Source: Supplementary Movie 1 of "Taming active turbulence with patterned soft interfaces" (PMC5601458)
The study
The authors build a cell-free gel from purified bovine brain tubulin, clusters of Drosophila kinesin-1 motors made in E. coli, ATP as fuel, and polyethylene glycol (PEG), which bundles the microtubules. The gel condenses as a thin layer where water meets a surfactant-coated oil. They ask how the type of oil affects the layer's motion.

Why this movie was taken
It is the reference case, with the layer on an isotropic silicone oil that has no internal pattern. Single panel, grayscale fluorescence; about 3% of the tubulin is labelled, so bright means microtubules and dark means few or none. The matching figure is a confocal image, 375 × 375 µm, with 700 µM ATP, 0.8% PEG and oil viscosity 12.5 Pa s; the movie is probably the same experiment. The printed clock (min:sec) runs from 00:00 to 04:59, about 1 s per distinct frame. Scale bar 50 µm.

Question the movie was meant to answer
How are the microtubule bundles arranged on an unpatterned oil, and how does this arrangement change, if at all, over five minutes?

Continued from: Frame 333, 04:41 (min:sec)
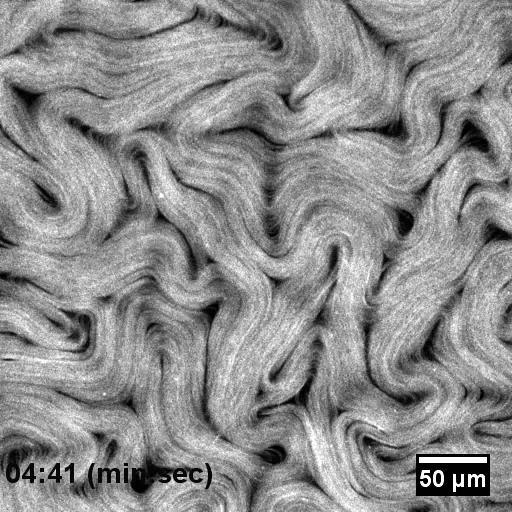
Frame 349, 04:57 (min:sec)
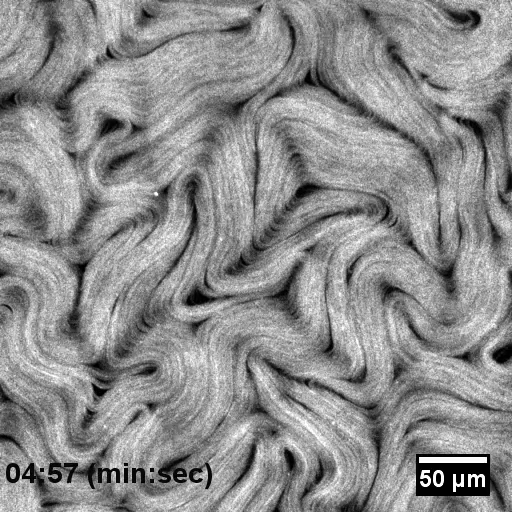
The motors have turned the central V into a new aligned boundary, then broken the layer beside it. The V's kink line loses its ladder by about 04:52, leaving a clean seam of about 95 µm between nearly parallel bundles. The arch below it stops climbing, curls over, and is swept rightward at roughly 3 µm/s. From its slit a ladder-crossed parting of about 70 µm spreads back down and left by 04:57, where two alignments meet steeply.

The straight limb beneath the arch fails too. A strand-spanned patch at its base spreads by 04:49 into a seam of about 90 µm. The limb then buckles into a tight S as the seam loses strands and thins, so bundles are probably rejoining. At left, a hairpin core opens into a gap, then largely closes.

After nearly five minutes, individual folds last only seconds, but fold size looks similar and no shared direction has emerged. On this unpatterned oil, ATP-driven motors appear to sustain turbulence without visible slowing.

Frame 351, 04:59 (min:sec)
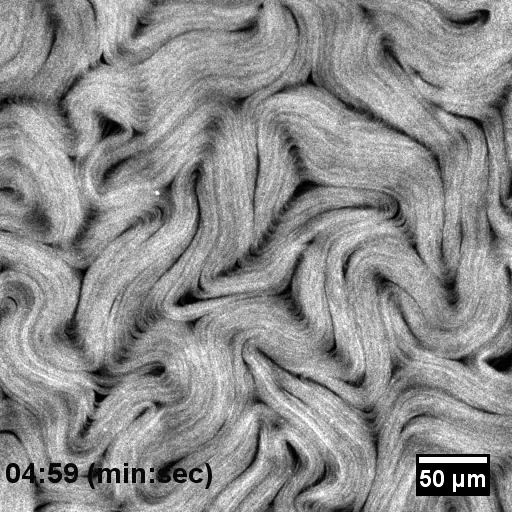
The motors are still extending the layer at the close, continuing folds already under way rather than starting new ones in these two seconds. The curled arch right of centre is carried rightward about 10 µm while the finger at the other end of the neighbouring bundles pushes left about 7 µm. Their ends separate by roughly 17 µm, while a bright speck farther left barely moves, so this is local extension, probably from motor sliding, not drift. In the deep U on the right, the dark end of the slit advances about 10 µm (5 µm/s, +1/2-like), with arched strands now crossing it: bundles are probably beginning to part at the bend. At the right edge, a microtubule-poor gap enlarges as its bordering hairpin sharpens.

So on this oil, bundles stay aligned only locally, losing their common direction within about 55 µm, and keep rearranging for five minutes. The flow holds near 2.2 µm/s and roughly 30–35 defects of each sign fill the field throughout, so the layer neither coarsens nor slows, and no shared direction appears. That fits sustained active turbulence set by the gel itself, though comparison with a patterned oil is needed to show what the oil can impose.

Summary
Kinesin clusters spend ATP to slide PEG-bundled microtubules, probably mainly antiparallel ones as in other work [PMC6104062], so this thin layer keeps extending, bending and tearing. At 00:00 it was already folded, with bundles aligned only locally. By about 00:20 few of those folds could be traced, and by 00:37 the pattern was almost entirely new. Hairpins moved head first, as +1/2 defects do in extensile nematics: their cores ran at a median of 3.6 µm/s, mostly between 1.3 and 5.7, while −1/2 cores moved at about half that. Bent bundles parted to make new defect pairs (00:26, 03:46). Opposed hairpins drew bundles into aligned bands (01:19, 04:02), which then buckled: a wide band folded into a zigzag within seven seconds by 01:42, and another swung into an S by 03:23. Where bending concentrated, bundles parted along strand-crossed kink lines, many of which lost their strands and healed within roughly 10 s (02:24, 02:48). A lens-shaped domain lengthened from about 100 to 160-170 µm by 03:41. Specks moving in different directions rule out simple drift. At 04:59 the layer was still extending, without slowing.

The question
The movie answers this clearly in description, partly in explanation. On this unpatterned oil, bundles align side by side over tens of micrometres, losing their common direction within about 55 µm, and curve into hairpins and arches that point every way, with microtubule-poor gaps where alignment fails. At any one place the alignment is half forgotten in about 7 s and nearly gone by 20–30 s. Yet from first minute to last the flow stays near 2.2 µm/s, roughly 30–35 defects of each sign fill the field, and the alignment range is unchanged, with no shared direction. So the arrangement changes constantly while its general character persists, as expected of active turbulence. One movie cannot show what sets the fold size. In other work, more viscous oil gave more numerous, slower defects [PMC6104062], so comparison across oils and ATP levels is the test.

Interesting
Cracks may be the wakes of moving defects. By 01:29 a crack spanned about 80 µm; its front was a +1/2 core moving at about 5 µm/s, while its rear kept to the speed of the flow, about 2.4 µm/s. I am moderately sure, although material leaving the focal plane could also look dark. Z-stacks with sparsely labelled microtubules would test this; varying PEG would show whether depletion sets healing time.

Neighbouring bundles buckle almost in register (01:42, 04:02), with crests 70-80 µm apart in the first case, and advancing arches often meet the fold. The buckling is clear; that arches choose its site is a guess. Correlating defect paths with later crests, or steering an arch with light-controlled motors, would test it.

Hairpins outrun a single kinesin, which steps at just under 1 µm/s in other work, and so does the material itself: bright specks travel at a median of about 1.8 µm/s and up to about 5. The speeds are fairly certain; summed sliding is only the probable cause. Polarity-marked microtubules could show whether fast-extending regions are antiparallel.

